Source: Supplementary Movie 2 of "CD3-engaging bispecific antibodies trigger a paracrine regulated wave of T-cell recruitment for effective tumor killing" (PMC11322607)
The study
The authors print tumoroids of BT474 cells (a HER2-positive human breast cancer line) into collagen gel in 96-well plates, add healthy-donor human T-cells on top, and test bispecific antibodies that bind CD3 on T-cells with one arm and HER2 on tumor cells with the other.

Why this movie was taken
It compares two antibodies, each at 1 µg/mL, with the same high-affinity CD3 arm and a high-affinity HER2 arm. Left panel: HER2 arm 169, binding a membrane-proximal epitope. Right panel: HER2 arm 153, binding a membrane-distal epitope. The gel surface was sloped; the tumoroid lies under the higher side and T-cells and antibody were added on the lower side. Blue, Hoechst (tumor nuclei); green, CellTracker CMFDA (T-cells); red, propidium iodide (dead cells). Maximum projections of confocal stacks (10 µm steps), one per hour for 72 h; the printed clock starts at initial T-cell contact with the tumoroid, about 36 h after T-cells and antibody were added. Scale bar length is not stated for the movie (100 µm in the related figure).

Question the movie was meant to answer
Does the HER2 epitope bound by the antibody affect where T-cells go relative to the tumoroid, and tumor cell viability, over time?

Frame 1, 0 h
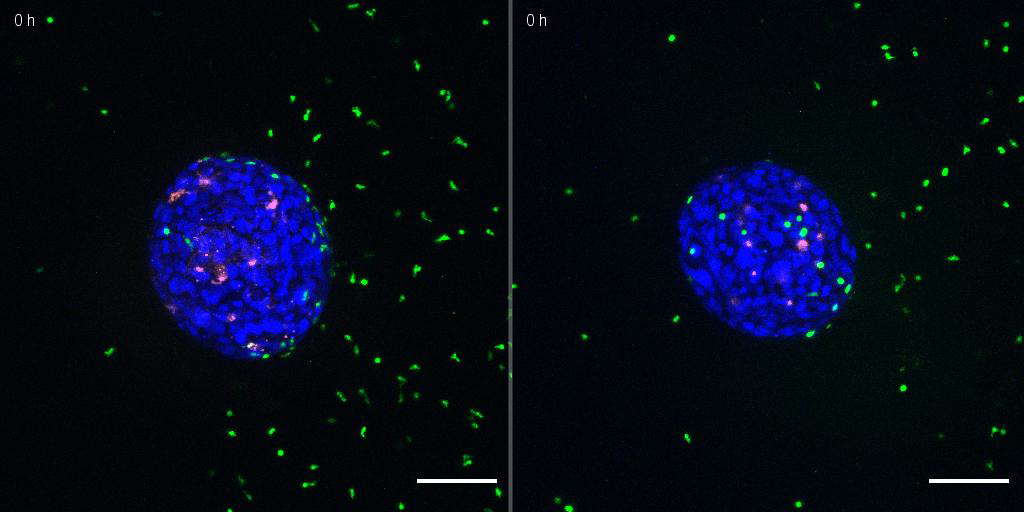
Each tumoroid is a compact ball of HER2-positive BT474 breast cancer cells in collagen, and T-cells must crawl through the matrix to reach it. The bispecific antibody supplies a target that the T-cells' own receptors need not recognise: one arm holds HER2, the other CD3, so a bridged contact can trigger T-cell receptor signalling. In other work, such contacts form cytolytic synapses, through which perforin and granzymes kill the target, and activated T-cells release cytokines and proliferate. A membrane-proximal epitope (169) should allow a tighter synapse than a distal one (153), so the comparison asks whether that geometry changes T-cell accumulation and killing.

Both tumoroids are still largely intact, with densely packed Hoechst-labelled nuclei and smooth borders. The few propidium iodide patches probably include baseline death, although antibody has been present for about 36 h. T-cells are more numerous on one side, as expected from the sloped gel, and many are elongated or irregular, consistent with crawling. With 169, several lie flattened along the tumoroid edge facing that supply; with 153, fewer are nearby, and some rounder ones overlap the tumoroid. Projection cannot tell whether those have infiltrated or lie above or below it. The unequal starting T-cell numbers matter for later comparison.

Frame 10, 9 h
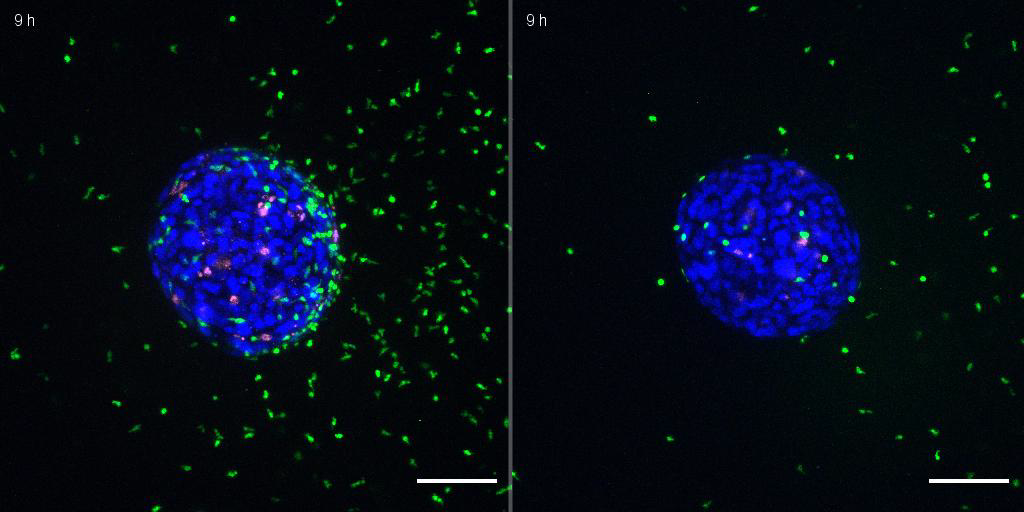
With antibody 169, T-cells are now accumulating where they meet HER2-positive cells. Their numbers in the supply-side gel nearly double from 0 h, and by 8-9 h they form a dense, partly clustered rim on the tumoroid side facing the supply, with more cells overlapping its outer nuclei. Bridged contacts probably hold arriving cells there. Because the gel fills too, retention alone cannot explain the increase: activated T-cells may be releasing chemokines that recruit others, although continued entry from a larger starting supply is also possible. Division may contribute, but individual cells cannot be traced at hourly intervals.

With 153, T-cells remain sparse and often rounded, with no sustained build-up at the tumoroid, so there is little sign of self-reinforcing recruitment.

Killing lags behind accumulation. A new propidium iodide patch appears at the outer edge of the crowded 169 rim at 7 h and persists, suggesting local cytotoxicity, but both tumoroids remain largely intact and 153 shows no rise in death.

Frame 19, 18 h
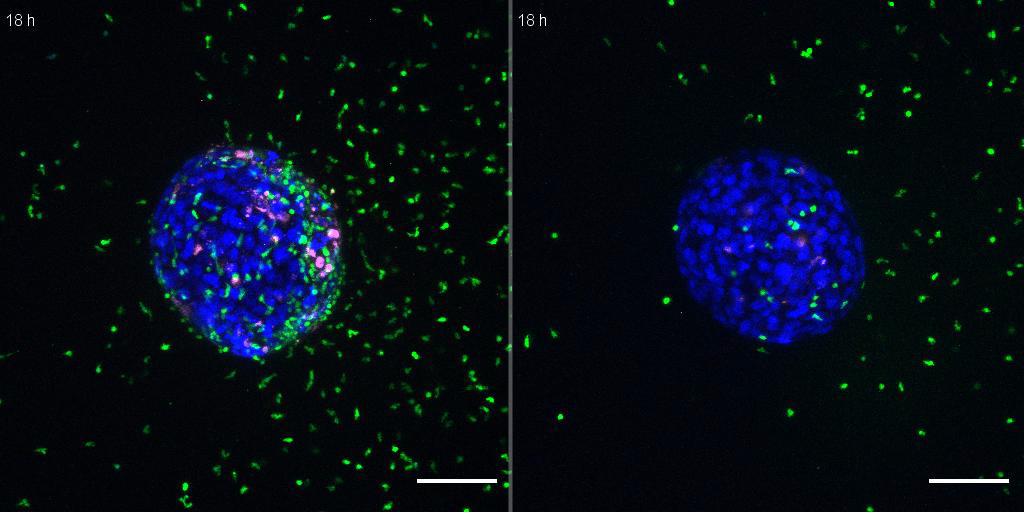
With antibody 169, T-cell engagement is now turning into local killing. T-cells spread from the rim over a broad band of the supply-facing side, and more overlap nuclei across the rest of the tumoroid, suggesting infiltration, though projection cannot prove depth. The supply-side gel is no longer filling, so the continued build-up favours retention by bridged HER2-CD3 contacts over supply alone.

Death follows in the same place: a propidium iodide patch appears at one edge by 12 h, then several large, bright ones arise in the crowded band around 15 h and persist. Their size suggests tumor cells rather than T-cells. By 18 h, Hoechst-labelled nuclei there look sparser, though overlying T-cells may mask some. Death clustered at contacts fits synaptic perforin and granzyme delivery; the delay probably reflects T-cell activation and repeated hits.

With 153, T-cells in the supply-side gel become clearly more numerous from about 12 h, yet the number overlapping the tumoroid stays near 20-25 and no rim forms, so extra supply alone does not make T-cells accumulate. Its nuclei stay intact without a rise in death, and the tumoroid is about 7% wider than at 0 h, consistent with continued tumor growth.

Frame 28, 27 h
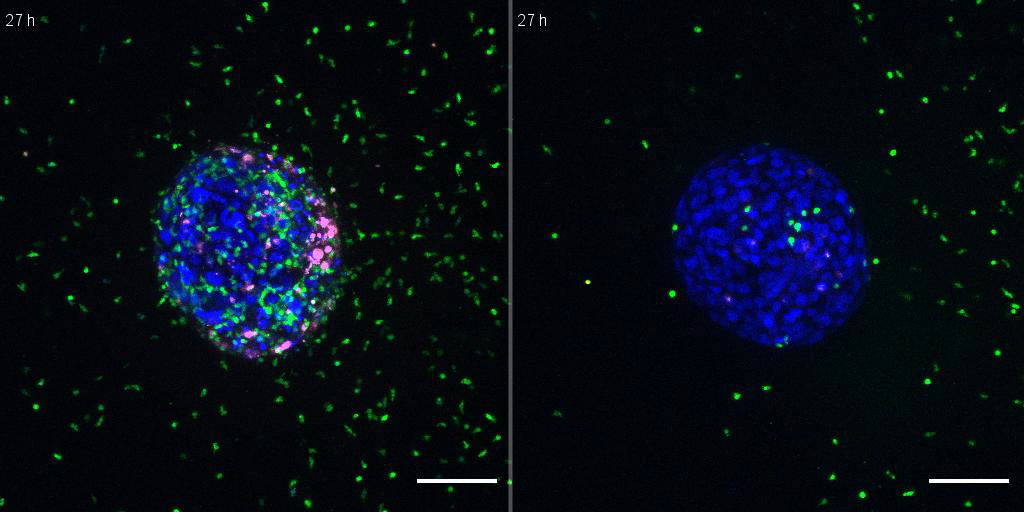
With antibody 169, the T-cells' attack is spreading from the supply-facing edge across the tumoroid. The T-cell-rich band thins at that edge, while T-cells become denser between nuclei further in and toward the far side. They probably detach from spent targets and engage living HER2-positive neighbours, as in serial killing described elsewhere, though T-cell death or CMFDA loss could also thin the rim.

Dead cells mark where the attack began: the propidium iodide patches there enlarge and merge through 27 h, and new ones appear along a neighbouring stretch of edge from about 24 h. Remaining nuclei look sparser and unevenly spaced, but the tumoroid keeps its outline, and death still trails the T-cells' spread, suggesting that newly reached cells need sustained or repeated hits.

With 153, the few T-cells overlapping the tumoroid neither multiply nor trigger more death. Tumor nuclei stay densely packed while the tumoroid widens steadily, by about 11% since 0 h, so its cells are probably still dividing. One isolated T-cell in the gel turns propidium iodide-positive at about 25 h, away from any target; two small cells in the 169 gel do so at 21-22 h, so such scattered death is not particular to either antibody.

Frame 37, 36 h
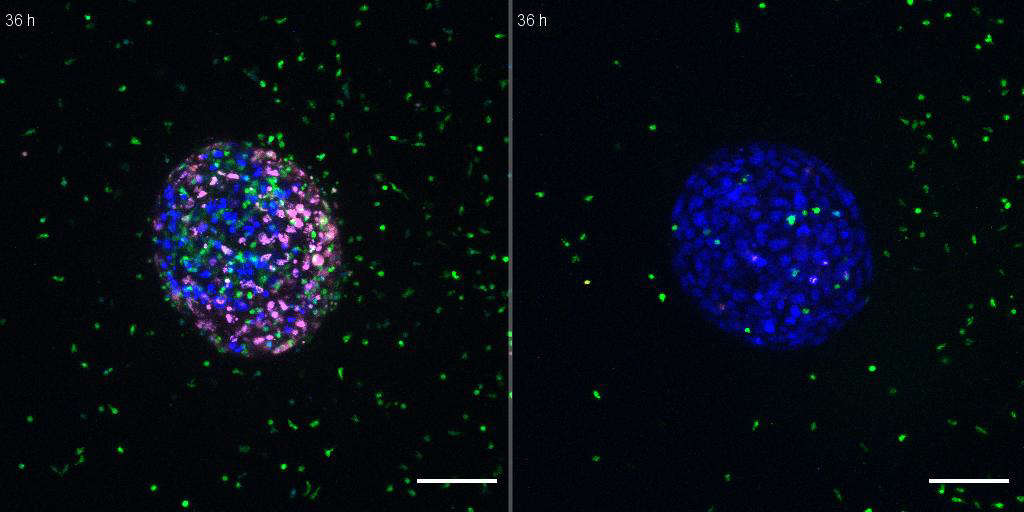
With antibody 169, killing is now catching up with the T-cells' earlier spread. Propidium iodide-positive cells extend inward from the supply-facing side, fill another stretch of edge by about 32-33 h, and by 36 h are scattered through the middle and into the far half. About two thirds of the nuclear area is positive on the supply-facing half, but only about a quarter on the far half. Nuclei that still exclude the dye become smaller and more separated, and the last large Hoechst-labelled body breaks up by 36 h, consistent with dying cells condensing their chromatin. The outline barely shrinks, perhaps because collagen and debris hold it.

T-cell signal in this tumoroid falls, most clearly after 32 h, and the gel thins too, so cells are not simply returning there. As HER2-positive targets die, bridged contacts should release; T-cell death or CMFDA dilution by division may add to the loss. Bright corpses may also hide some T-cells, and gel T-cells dim modestly with both antibodies, so some label loss may be common to both.

With 153, a few T-cells still overlap the tumoroid, but nuclei stay dense and only small, isolated propidium iodide spots appear. Contact alone does not appear to trigger sustained killing.

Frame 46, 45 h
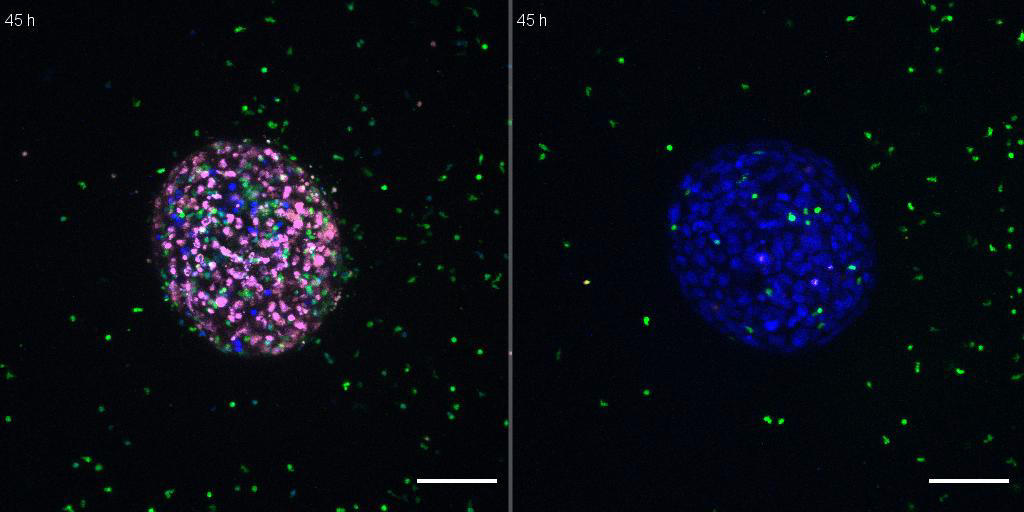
With antibody 169, most tumor cells are now dead. Propidium iodide-positive cells fill the far half between 36 and 42 h, and a central group of Hoechst-only nuclei holds out until about 42 h before most turn positive by 44 h. By 45 h about 85% of the nuclear area is positive, and the rest lies in scattered nuclei and a few small groups.

Death keeps rising without a fresh T-cell influx, and T-cell signal thins in tumoroid and gel. Because propidium iodide enters only once the membrane fails, many of these cells were probably committed to die earlier, by T-cells already among them. Diffusing cytokines could also contribute: in other CD3xHER2-treated BT474 tumoroids, interferon-γ and TNF released by engaged T-cells killed tumor cells they had not bound [PMC11967296].

With 153, T-cells in the supply-side gel now reach about 60% of the thinned number with 169, and about 70% of what 169 had at 0 h, yet they still build no rim. Some stay at the same spots over the tumoroid for hours while the surrounding nuclei remain dense and almost free of propidium iodide. Low T-cell supply alone therefore looks a weaker explanation, although 169 started with more.

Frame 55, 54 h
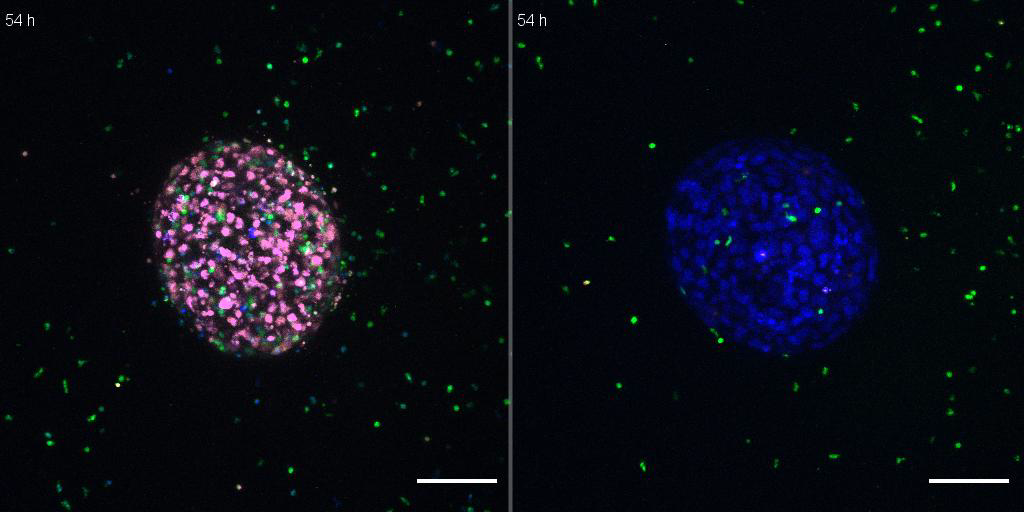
With antibody 169, T-cell-directed killing is running out of living targets. The last small groups of Hoechst-only nuclei persist to about 46 h, and most have become propidium iodide-positive by 48 h. By 54 h about 97% of the nuclear area is positive, and some of the few remaining unstained nuclei may belong to T-cells. The dead tumoroid neither collapses nor disperses, so collagen and debris probably hold the corpses in place.

T-cells with 169 remain among the dead cells without a new influx. About a third of those in the gel now have weak CMFDA and visible Hoechst, against fewer than a tenth with 153. This supports CMFDA dilution by division after activation, although stress or dye leakage is possible. One T-cell in the gel becomes propidium iodide-positive at about 51-52 h, joining about six earlier ones; with fewer gel T-cells, 153 has two, so T-cell death adds only a little to the loss.

With 153, T-cells come and go over the tumoroid and a few linger, but its nuclei stay dense, with only the same isolated dead spots. The tumoroid is now about a fifth wider than at 0 h. Hoechst dims slightly without death, perhaps through bleaching or dilution as tumor cells divide.

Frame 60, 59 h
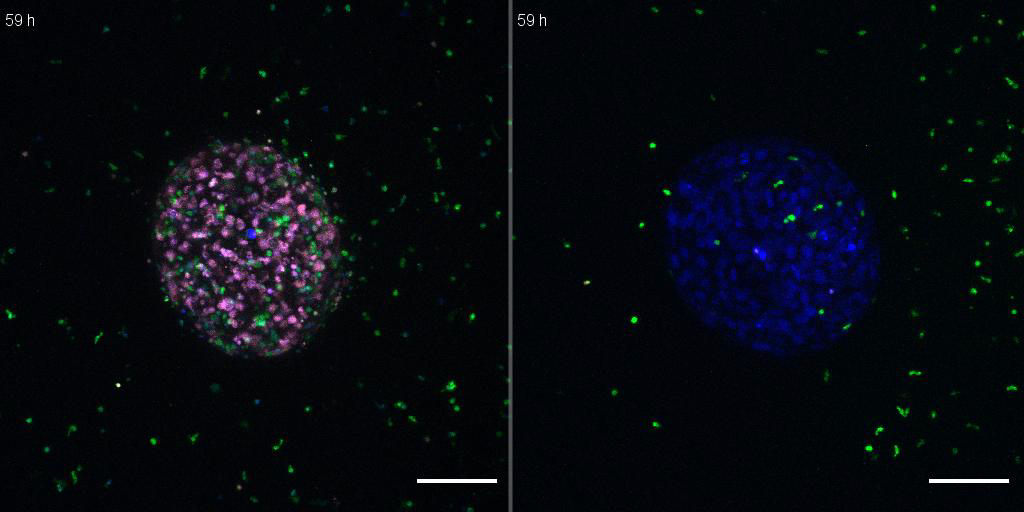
With antibody 169, killing is essentially complete, and T-cells now crawl among corpses with almost no living target left. The dead tumor cells stay in place, and nearly all nuclei remain propidium iodide-positive. Their signal weakens by about a third from 55 to 59 h, but this reports neither recovery nor corpse breakdown: Hoechst falls by the same fraction over the same hours in the intact 153 tumoroid, and isolated dead cells in the 169 gel dim too, while CMFDA in gel T-cells largely holds. Reduced detection of Hoechst and propidium iodide, such as weaker excitation or bleaching, therefore explains it best. Dim nuclei also look smaller and grainier, which weaker signal alone could produce. In another movie of this study, dead tumor nuclei kept their propidium iodide for about a day.

T-cells persist among the corpses in small groups, seeming more prominent partly because the dead nuclei mask them less. One Hoechst-labelled object near the middle still excludes propidium iodide; its identity is uncertain.

With 153, T-cells remain motile and plentiful in the supply-side gel, and several overlap the tumoroid, one group near the same spot throughout. Still no rim forms and death does not spread, again separating T-cell presence from effective killing.

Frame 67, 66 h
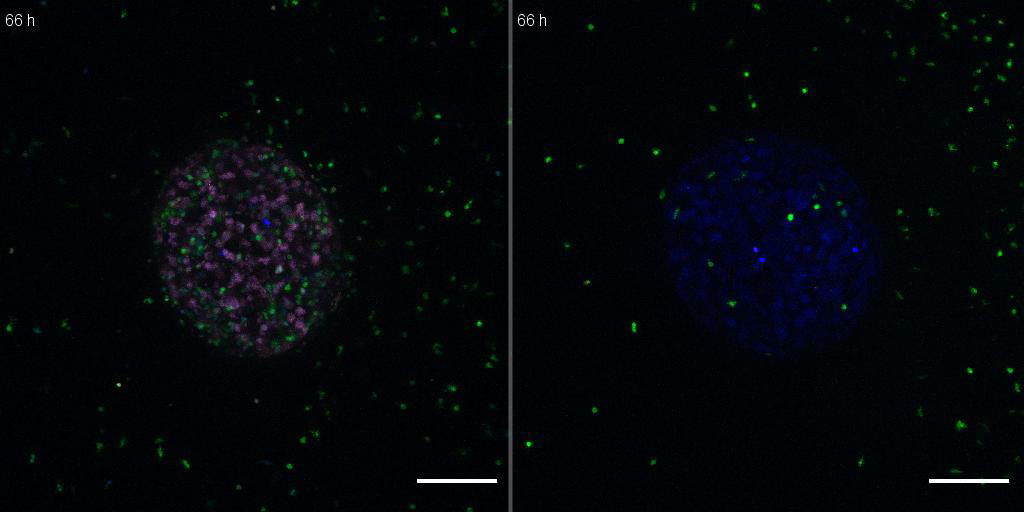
With antibody 169, little target is left to engage, and the dead tumoroid remains as a scaffold through which surviving T-cells move. Corpses keep their positions and outline. Their propidium iodide holds steady from 59 to 63 h, then drops abruptly by 64 h together with Hoechst in both tumoroids, so reduced detection rather than a change in the corpses explains the fall.

The central Hoechst-labelled object that excludes propidium iodide stays near one place until 65 h, and a similar one appears next to it from about 60 h. By 66 h both have shifted well beyond their own width while the corpses around them have not. Such movement suggests living, motile cells rather than stranded tumor nuclei, possibly T-cells that have lost CMFDA and taken up Hoechst.

With 153, T-cells roam the gel, including the side away from the supply, and one stays bright over the tumoroid. They still form no rim, and the tumor nuclei show no spreading death. Of three compact, Hoechst-bright nuclei, a central one has carried propidium iodide since about 36 h and is dead. The other two exclude it, and the one away from the centre has stayed compact and bright since about 56 h, too long for an ordinary mitosis, so condensed chromatin is likelier.

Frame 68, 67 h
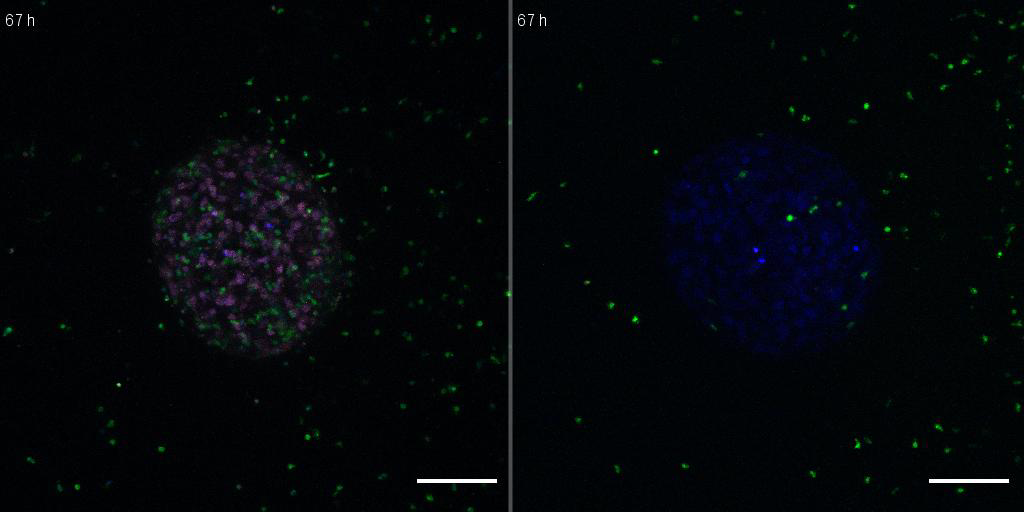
With antibody 153, T-cells keep searching the gel without settling into sustained attack. Over this hour, most free cells on the supply side change position, and hourly sampling is too coarse to match them one by one. Over the tumoroid, one round, bright T-cell stays put, as a cell at that spot has since at least 44 h, while its neighbours shift or change shape. A cell held in place could be bound to HER2, trapped in matrix or simply not migrating, but the nuclei around it gain no propidium iodide. The three compact Hoechst-bright nuclei, one of them dead, also stay in place with little change, as expected of condensed nuclei rather than passing mitoses.

With 169, the dead tumor cells hold their positions and T-cells remain among them, one strikingly elongated at the supply-facing edge, suggesting continued crawling. The central Hoechst-labelled object that excludes propidium iodide shifts slightly and dims, so its identity remains uncertain. The contrast between the antibodies is otherwise unchanged.

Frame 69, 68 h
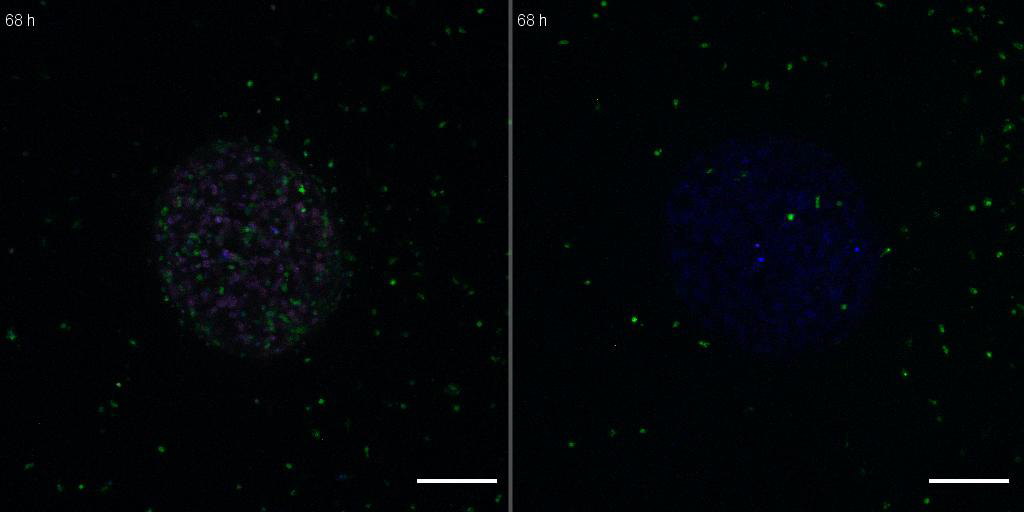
With antibody 169, T-cells still move among the dead tumor cells but find little left to kill. At the supply-facing edge, the elongated T-cell of an hour ago is gone, and a compact, bright one now sits just inside the border. They could be the same cell, rounded after crawling in, but hourly sampling cannot establish that. Corpses hold their arrangement, and their weaker propidium iodide is not recovery, since Hoechst also dims. The upper Hoechst-labelled object that excludes propidium iodide shifts slightly while the lower stays put, so motility remains uncertain.

With 153, the round T-cell over the tumoroid stays in place for another hour while T-cells nearby and in the gel change position or shape. Its persistence without new propidium iodide around it again shows that lingering is not enough to kill. The three compact Hoechst-bright nuclei, one dead and two excluding propidium iodide, also persist, as condensed nuclei would.

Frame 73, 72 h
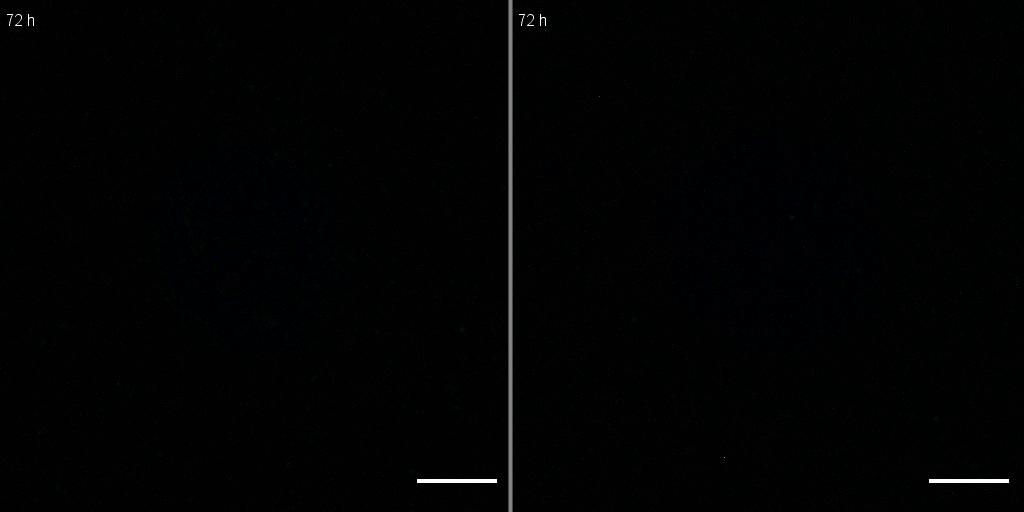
The biology shows no new turn before the signal is lost. The fade already under way with both antibodies now takes Hoechst, CMFDA and propidium iodide together to near-darkness at 72 h, so the loss reflects detection or the movie's ending, not cell death or T-cell departure.

Up to about 70-71 h, T-cells with 153 still change position, and several overlap the tumoroid, some at its supply-facing edge at 69 h. The round one stays in place to 71 h, with a faint trace at 72 h. No spreading death is visible at 69 h, but later absence of propidium iodide means little, because it also vanishes from the dead 169 tumoroid. That tumoroid keeps its outline, with T-cells among the corpses.

Overall, the membrane-proximal epitope went with T-cell accumulation and near-complete killing, and the distal one with neither. A tighter synapse is the probable reason, as shown for proximal epitopes of another target, FcRH5 [PMC5357723], although 169 began with more T-cells nearby.

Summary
BT474 cells carry HER2, and the bispecific antibody is meant to bridge it to CD3 so that T-cells crawling through collagen can kill them without recognising a tumor antigen.

With 169, T-cells built a rim on the supply-facing side by 8-9 h. Clustered tumor death appeared there around 15 h. T-cells had spread between nuclei across the tumoroid by 27 h, and propidium iodide-positive cells reached the far half by 36 h. The positive share of nuclear area was about 15% at 27 h, 46% at 36 h, 85% at 45 h and 97% at 54 h. T-cell signal fell from about 32 h, and the dead tumoroid kept its outline.

This sequence fits recruitment or retention, then synaptic killing, then loss of targets, although synapses and cytokines were not imaged.

With 153, T-cells moved through the gel and some lingered over the tumoroid, but they formed no rim. Its nuclei stayed dense without spreading death while signal remained readable. Hoechst and propidium iodide weakened at 55-59 h and again at 63-64 h with both antibodies, and all labels were nearly lost by 72 h, so late fading says little about viability.

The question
Within this pair the difference is clear: T-cells accumulated on and spread across the 169 tumoroid (9-27 h), and nearly all its tumor cells died (15-48 h). With 153, T-cells stayed sparse over the tumoroid, even after their number in the nearby gel rose from about 12 h, and its cells remained largely viable; 54 h shows the contrast best. The study's single-section movies, apparently of other tumoroids, show the same early difference in T-cell accumulation.

The movie answers only partly whether the epitope causes this. It shows one tumoroid per antibody, 169 began with about twice as many T-cells in the nearby gel, and there is no antibody-free control. Projection also cannot prove infiltration depth. A tighter synapse at the membrane-proximal epitope is a plausible mechanism, shown for another target, FcRH5 [PMC5357723], but it is not seen here. Replicates with matched T-cell numbers and measured HER2 binding would strengthen the link.

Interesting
1. The 153 tumoroid widens steadily by roughly a fifth between 0 and 54 h, and its nuclei move apart. The 169 outline widens by only about 5%, partly through T-cells at its rim, and stops by about 17 h as killing begins. BT474 cells probably keep dividing with 153 despite nearby T-cells. I am confident of the enlargement, less so of its cause, since swelling or flattening is possible. EdU labelling and volume measurements would test it.

2. By 54 h, about a third of T-cells in the 169 gel have weak CMFDA and visible Hoechst, against fewer than a tenth with 153. Activation and division could dilute CMFDA, with Hoechst taken up from dye in the medium or released by dying cells. Confidence is moderate, because stress or dye leakage could also contribute. Division-dye flow cytometry with CD25 and viability staining would separate these.

3. Some T-cells stay over the 153 tumoroid without death spreading around them; one spot keeps a round T-cell from at least 44 to 71 h. They could form contacts too weak to trigger killing, lie outside the tumoroid, or be too few: in other solid-tumor cells, sublethal hits add up to death only when T-cells are dense, and are repaired when they are sparse [PMC8410835]. Confidence is low. Higher-resolution 3D imaging with calcium and perforin reporters, plus antibody-free controls and higher T-cell doses, would distinguish these.

